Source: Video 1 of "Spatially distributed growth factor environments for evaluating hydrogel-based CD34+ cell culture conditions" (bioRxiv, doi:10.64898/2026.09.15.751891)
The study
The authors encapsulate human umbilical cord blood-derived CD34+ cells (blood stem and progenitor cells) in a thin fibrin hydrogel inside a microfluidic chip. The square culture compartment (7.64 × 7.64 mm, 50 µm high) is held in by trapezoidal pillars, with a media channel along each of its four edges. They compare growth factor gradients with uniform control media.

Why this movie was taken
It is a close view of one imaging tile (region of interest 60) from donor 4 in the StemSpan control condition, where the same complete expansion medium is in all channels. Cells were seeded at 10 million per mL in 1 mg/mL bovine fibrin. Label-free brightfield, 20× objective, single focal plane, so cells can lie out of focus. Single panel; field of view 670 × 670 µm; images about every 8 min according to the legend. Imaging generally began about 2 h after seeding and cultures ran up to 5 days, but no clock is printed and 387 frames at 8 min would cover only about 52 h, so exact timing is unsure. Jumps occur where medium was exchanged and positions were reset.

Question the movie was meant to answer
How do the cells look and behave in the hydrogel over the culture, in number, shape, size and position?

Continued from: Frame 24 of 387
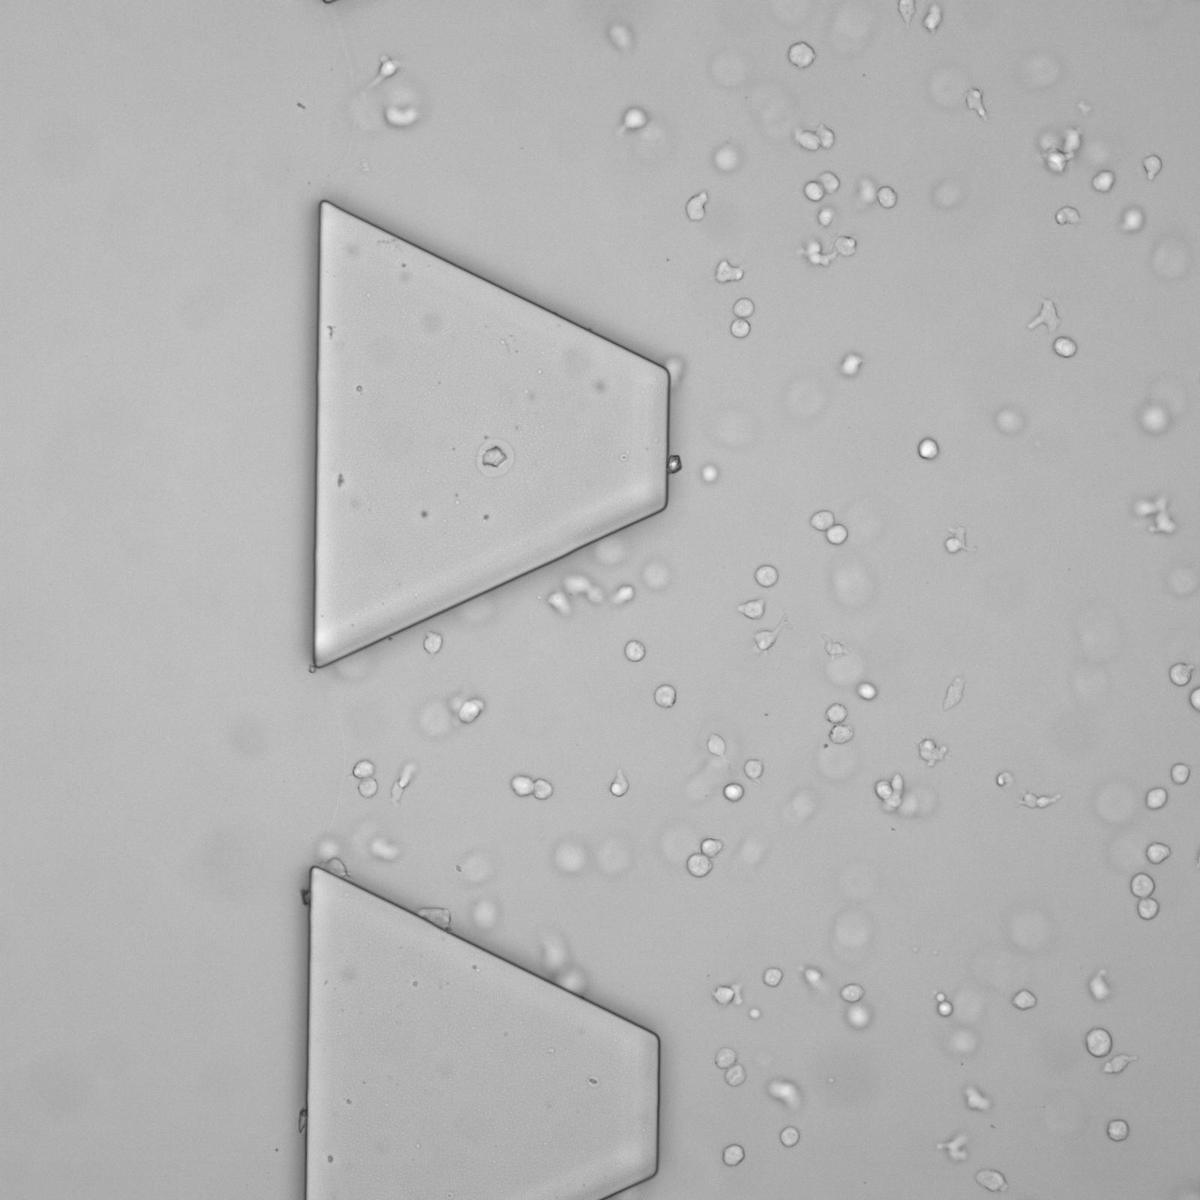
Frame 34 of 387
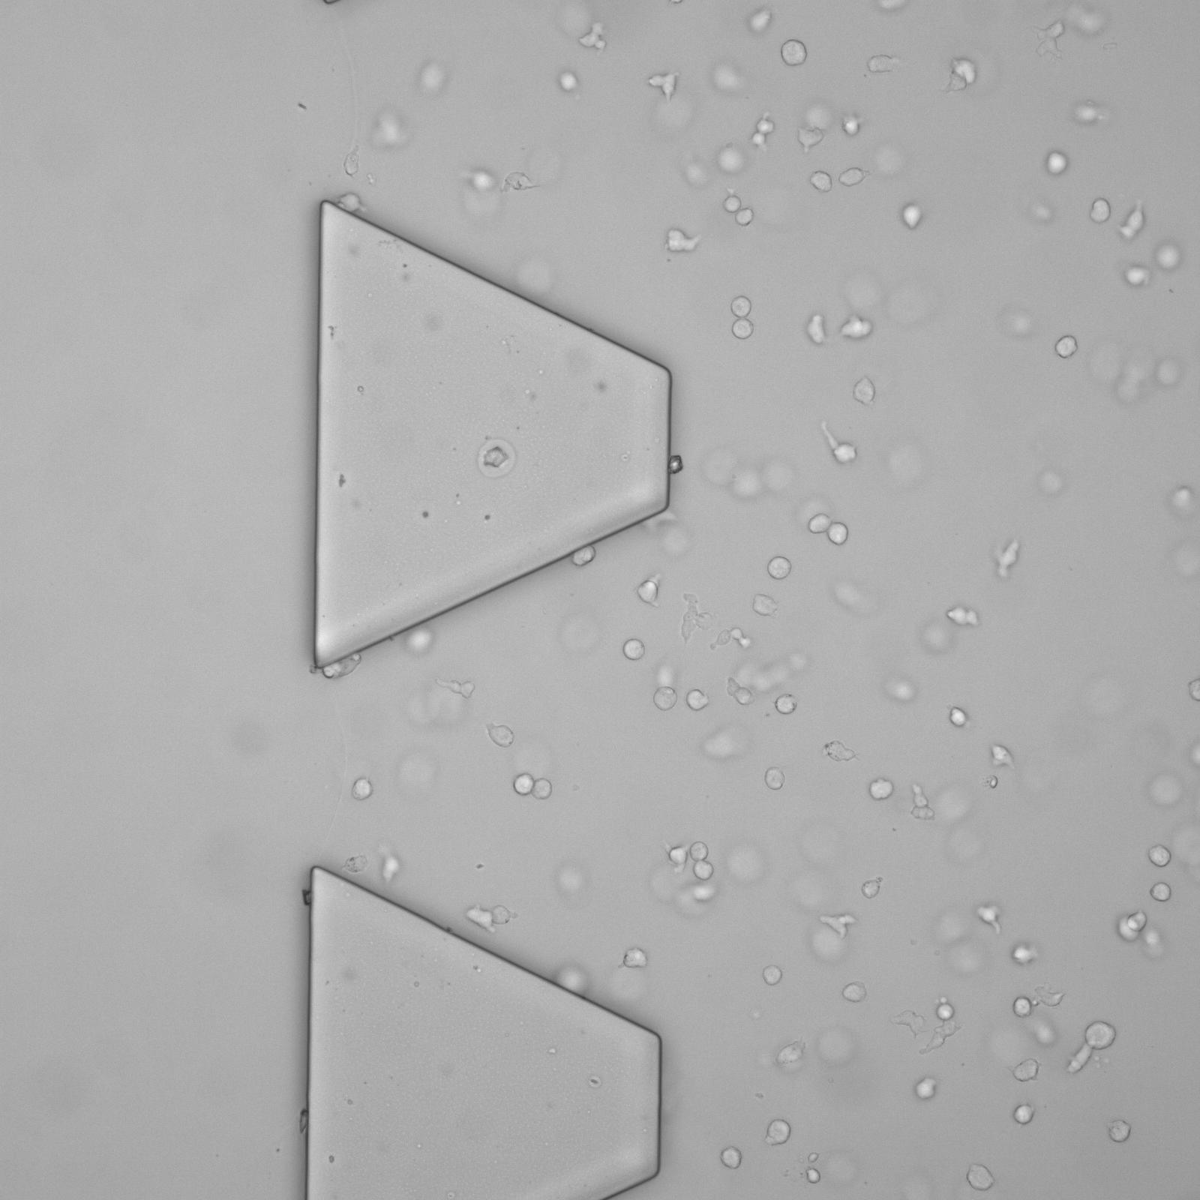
The progenitors keep dividing, and sister cells part on very different schedules. Deeper in the gel above the upper pillar's tip, a crawler seen at frames 26–27 stops and rounds up, holds still, and splits between frames 31 and 32. By frame 34 its daughters lie side by side, one with a small protrusion, so a motile cell pauses and rounds only for mitosis. In the gel off the lower pillar's sloping side, a round cell about 14 µm across sheds a passing neighbour and becomes two touching cells of roughly 10 µm between frames 27 and 28; that pair stays together through frame 34, about 1.6 h.

Another pair swivels repeatedly but never parts over all ten frames, about 2.7 h, so its cells are alive and mechanically active yet held together, perhaps by adhesion or a midbody bridge. A third pair separates around frame 31; its members roughen and drift tens of micrometres apart, probably as they rebuild protrusive actin. At the gel edge, one of the recent daughters appears to have left while the other stays.

Two large round cells deeper in the gel hold their places undivided, so size and roundness alone do not signal imminent mitosis. Crawlers brush past sitters, and some reach the gel boundary, but none is seen in the channel.

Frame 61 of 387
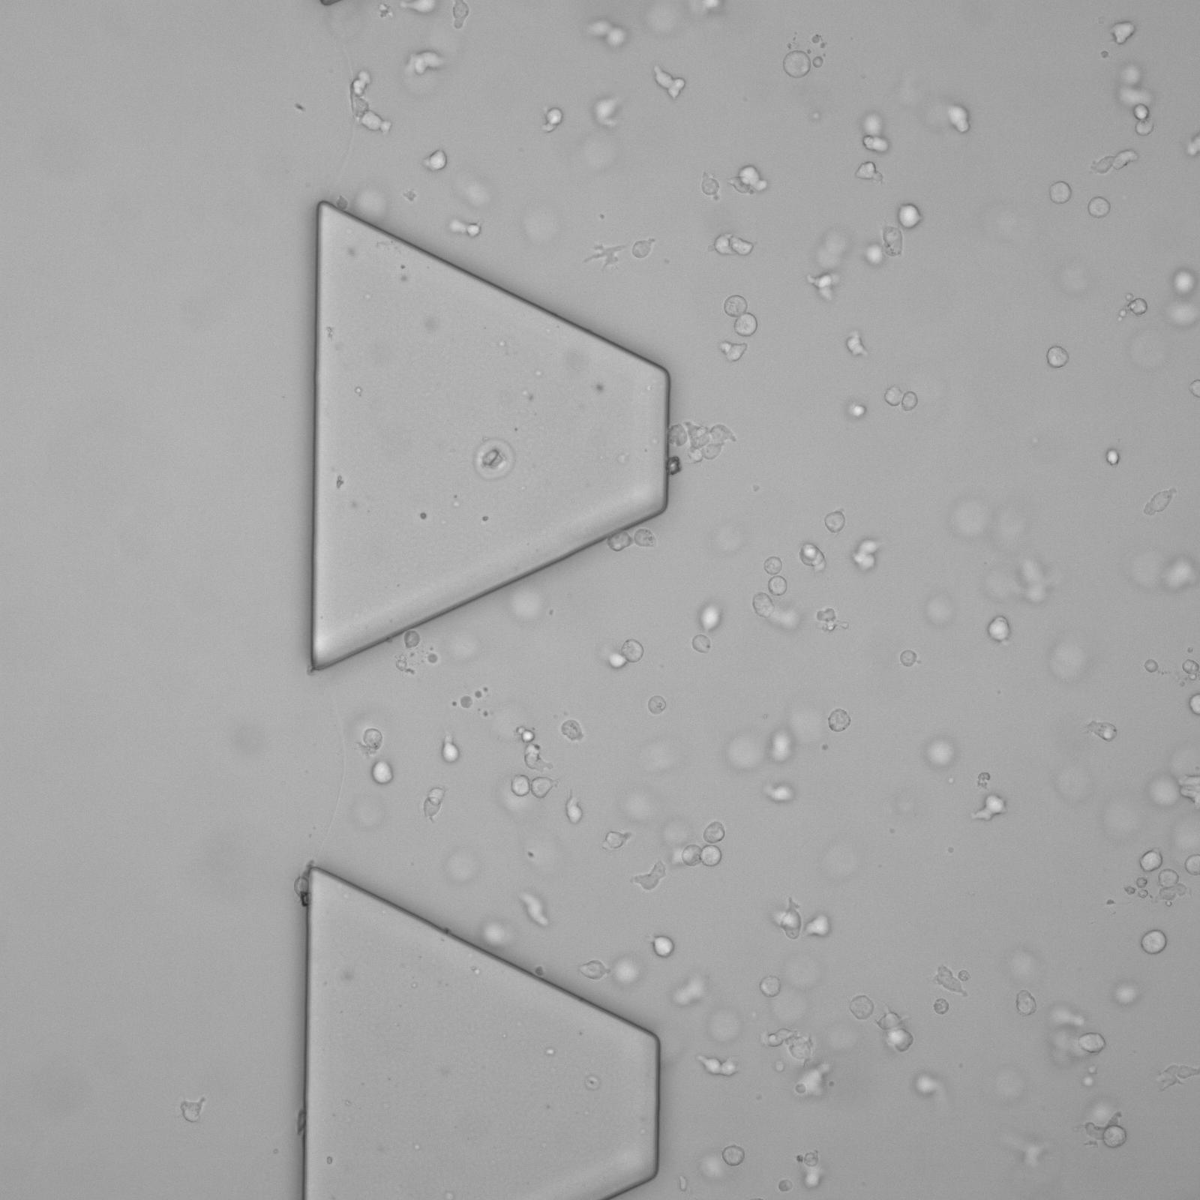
Two sister progenitors die by apparent apoptosis soon after they are born, while others keep crawling and cycling. Between the pillars, a stationary round cell splits between frames 38 and 39. Its daughters drift a little apart, then each breaks into a cluster of tiny round bodies, one by frame 47 and the other by frame 48, about eight frames or 2 h after the division. Blebbing into apoptotic bodies is the simplest reading, and near-simultaneous death suggests a fate or damage inherited from the mother. The debris lingers to frame 61, about 3.5 h, so clearance is slow. Similar clusters lie elsewhere, including around an intact round cell deeper in the gel. Without a death marker, apoptosis remains an inference.

At least two probable sister pairs stay together for all 27 frames, about 7 h, pivoting among passing crawlers. That outlasts most cytokinesis, so adhesion or restraint by fibrin now seems likelier than delayed abscission alone. One member has become pear-shaped, so polarising need not break the bond immediately.

An irregular cell now sits in the media channel, the first seen there. It enters view at frame 59 against the lower pillar's channel-facing wall and then moves off, changing shape each frame. It probably came round from the next gap, though flow could have carried it. Several irregular cells crowd the upper pillar's tip again.

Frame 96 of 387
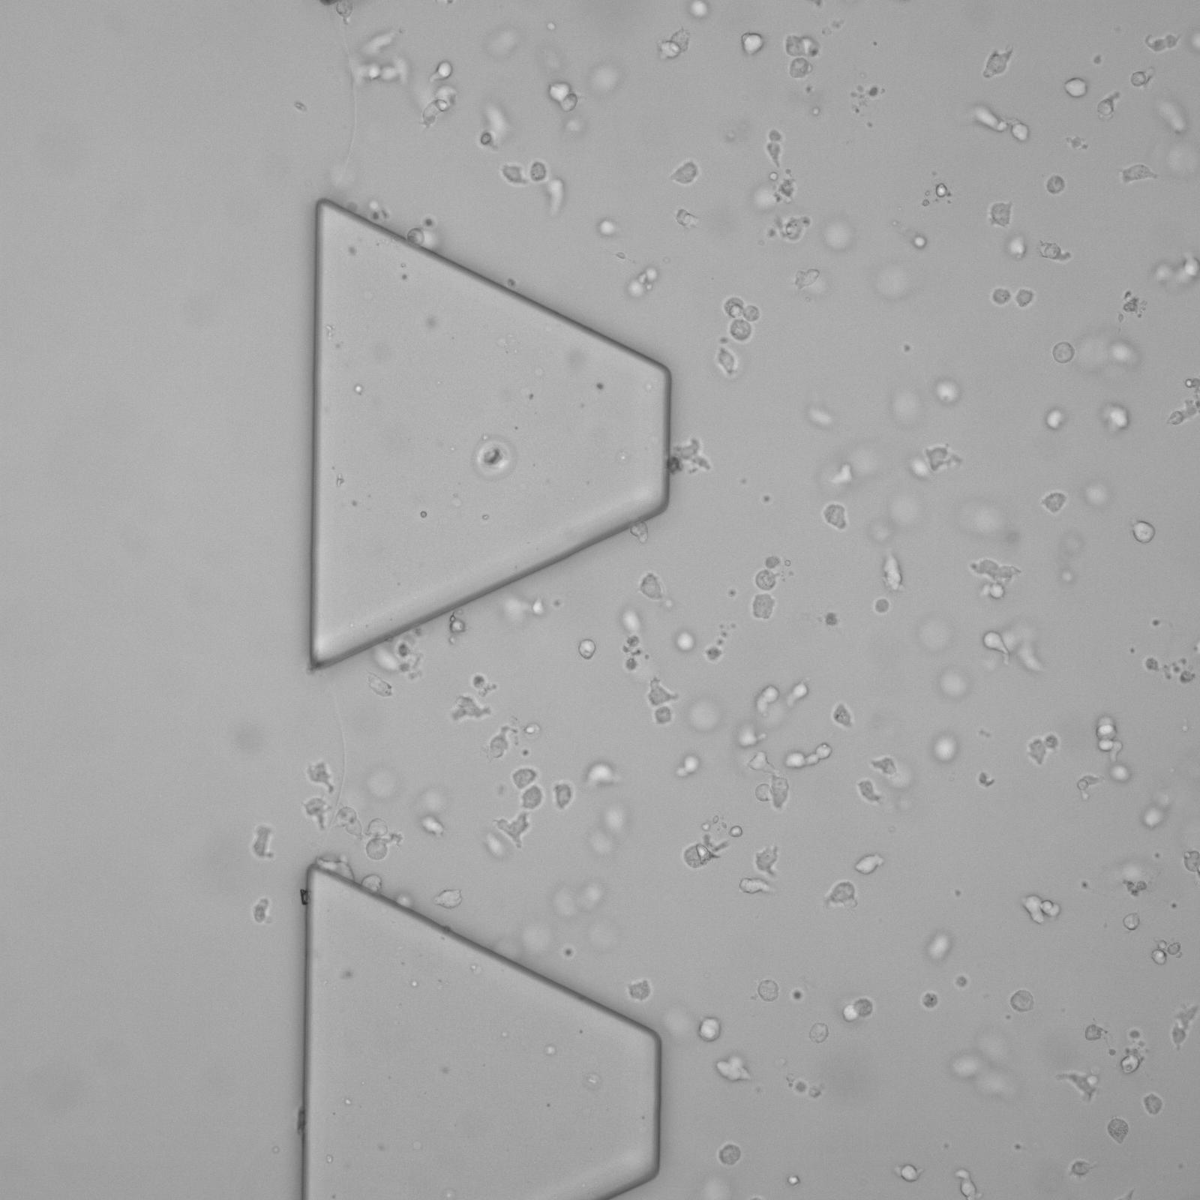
Progenitors now leave the gel, and at least one comes back. From about frame 71 single irregular cells sit just outside the edge by the lower pillar's corner. At frame 83 one lies off that corner; it roams outward at 88 and 89, then turns and reaches the edge again by 92–93, covering roughly 30 µm per frame, about 2 µm/min. Reshaping and a return to the gel mean it crawls and is not carried by flow, so fibrin is only a leaky barrier. Irregular cells gather at the corner from about frame 80; by 96 two lie just past the boundary and two more are in the channel.

Death also continues, again in newborn sisters. Off the upper pillar's sloping side, a stationary round cell divides between frames 70 and 71, and both daughters break into compact bodies between 77 and 78, seven frames or nearly 2 h later. More such clusters dot the gel and linger, so clearance is still slow.

Other touching pairs keep their places for all 35 frames, about 9 h, one near the upper pillar's tip and one between the pillars. Both have close neighbours at times, from division or arrival. A third pair's site instead holds a cell beside fragments and a dark rod of unknown origin.

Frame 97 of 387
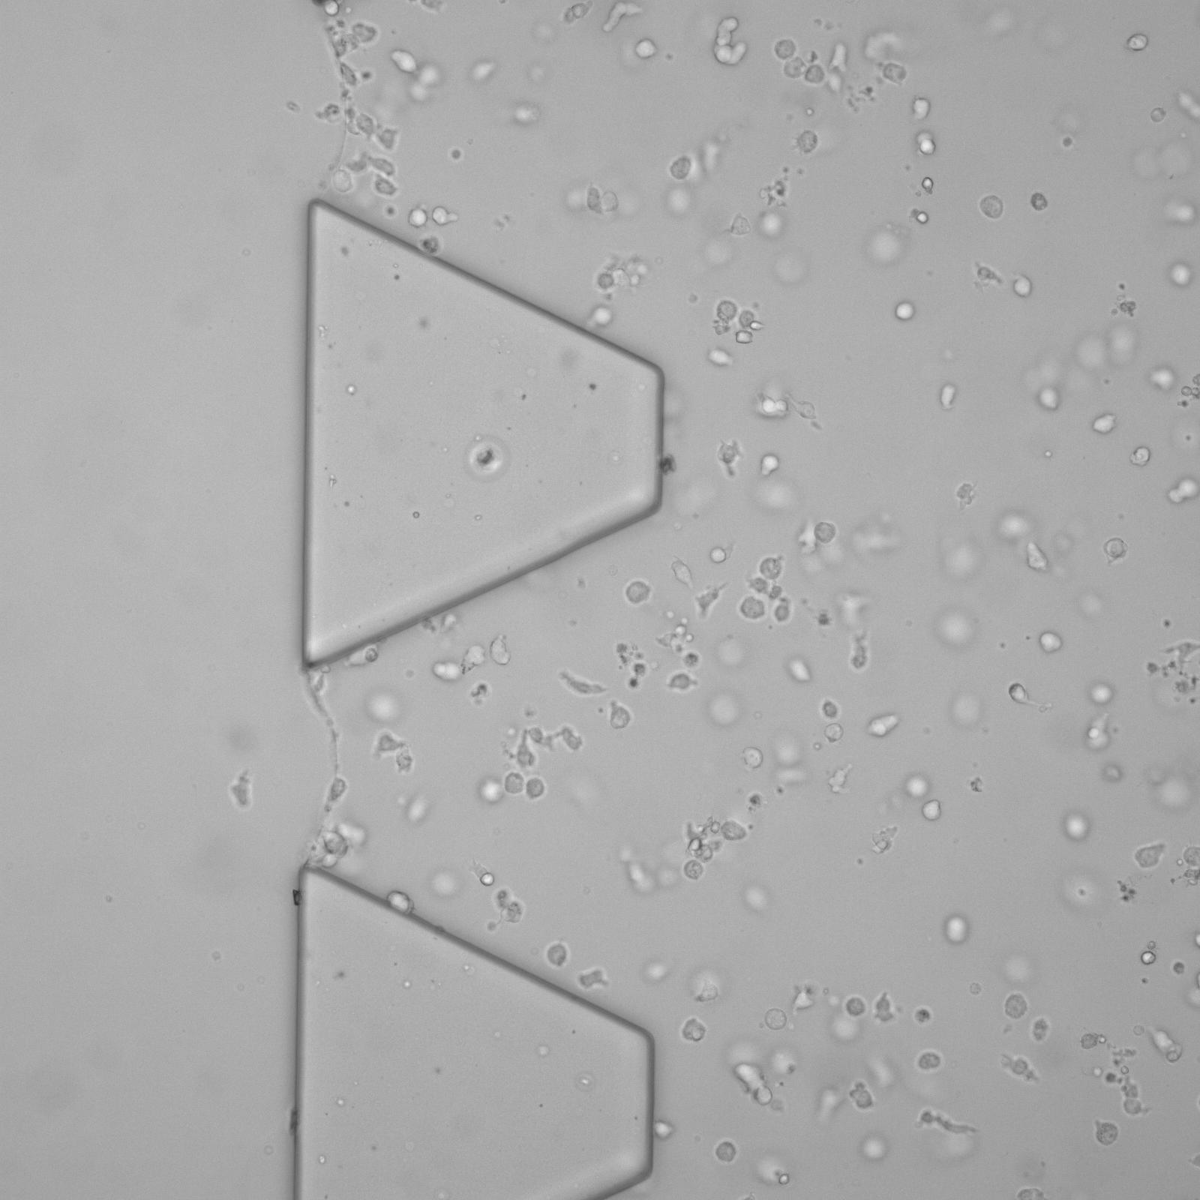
Progenitors now line the gel's edge, suggesting that the boundary holds or guides many of them. In the gap above the upper pillar, about a dozen cells or fragments follow the edge, where only a few sat nearby before. In the next gap the edge itself looks thicker and beaded, with an oval cell on it and more cells in the lower pillar's corner; the beading could be small particles, fragments or thinly spread cells caught on the fibrin.

This change is too broad for one ordinary interval. The whole view also shifted slightly and focus changed, so a medium exchange and a pause of several hours probably intervened; the companion video's clock jumps about 5 h at the matching point. Crawlers may have been caught at a denser fibrin rim, or drawn by fresh cytokines and nutrients. Identical channels do not guarantee uniform conditions inside the gel, so random crawling is only one option. Flow could also have contributed, and may have removed some of the cells just outside; one irregular cell remains in the channel.

Long-lived groups by the upper pillar's tip and between the pillars can still be recognised, so the gel itself held. The group off the tip's lower corner now has about five cells, from division or arrival. Probable apoptotic debris also persists.

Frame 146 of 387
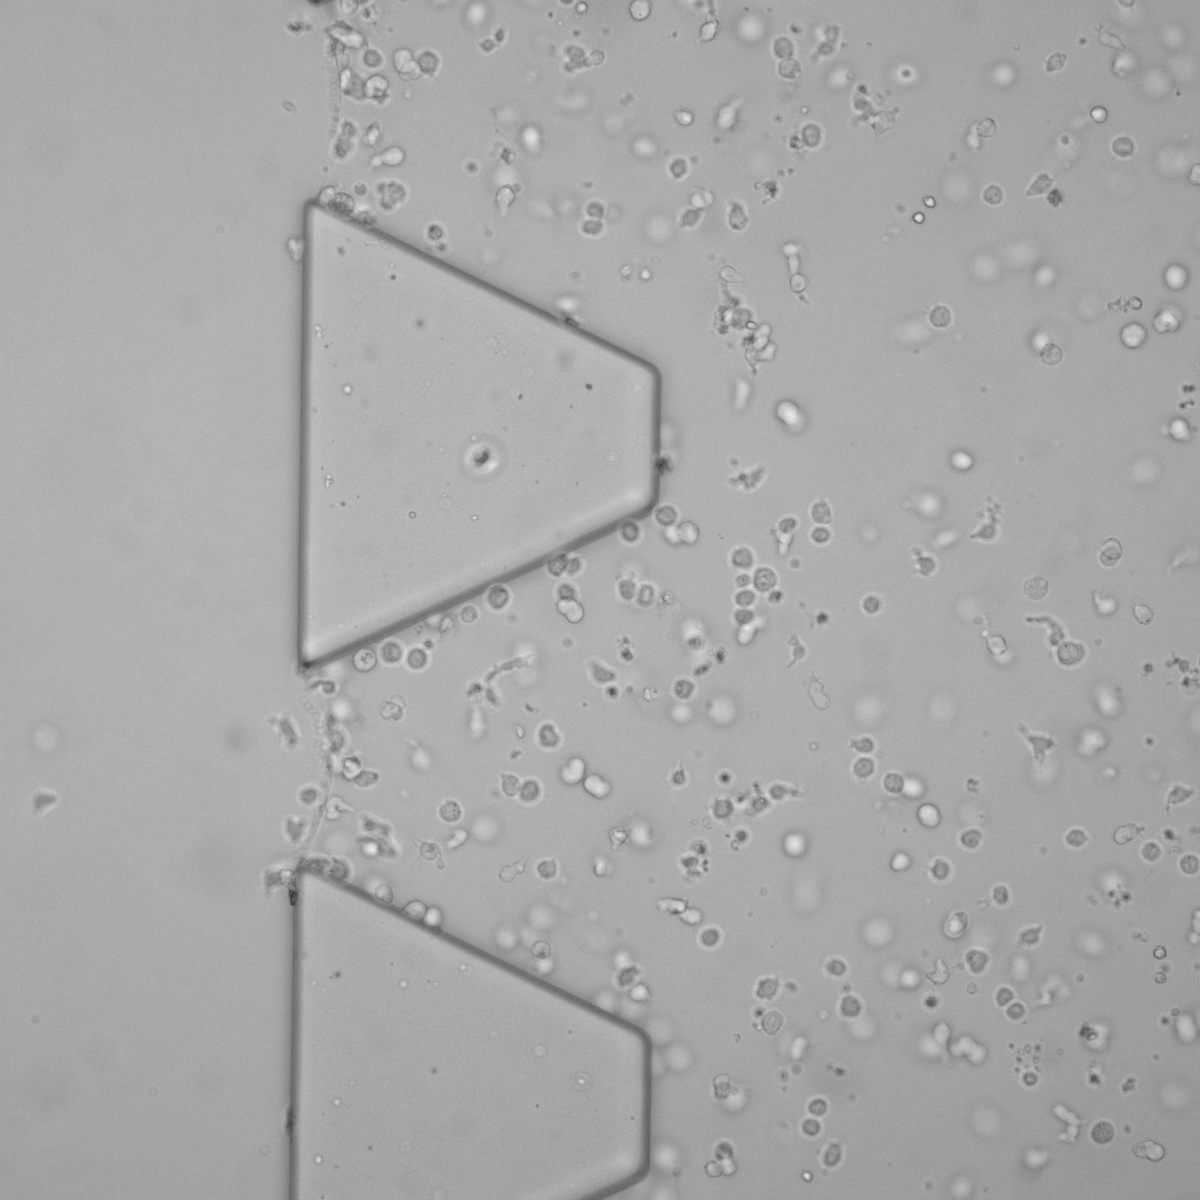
The progenitors are now visibly denser, and a colony is seen to grow in place. Off the upper pillar's tip, one member of a stationary pair pinches in two at frames 109–110 and the other splits at 116–117, leaving four round cells in a row that stays put. Division with little dispersal therefore builds groups directly. Yet between the pillars a pair apparently born at frame 17 still occupies its site undivided, some 40 h later by the companion clock, joined at times by a third cell. Progenitors in the same gel thus differ widely, and these two may be slow-cycling.

The rim is not only a wall for cells. Tiny particles gather in the channel and along the edge after frame 97, then break through as a band that sweeps inward between frames 118 and 125 at about 60 µm per frame, roughly 3 µm/min. That suggests slow fluid flow through the fibrin, while resting cells stay anchored.

Cells and particles crowd the gap between the pillars at frame 113; the cells have largely left by 121, when several lie outside, and gather again by 146 with more in the channel. Escape therefore comes in bouts. Round cells also accumulate along the upper pillar's lower side, from local division or crawlers stopped at the wall. Dark, probably apoptotic fragments persist, so clearance remains poor.

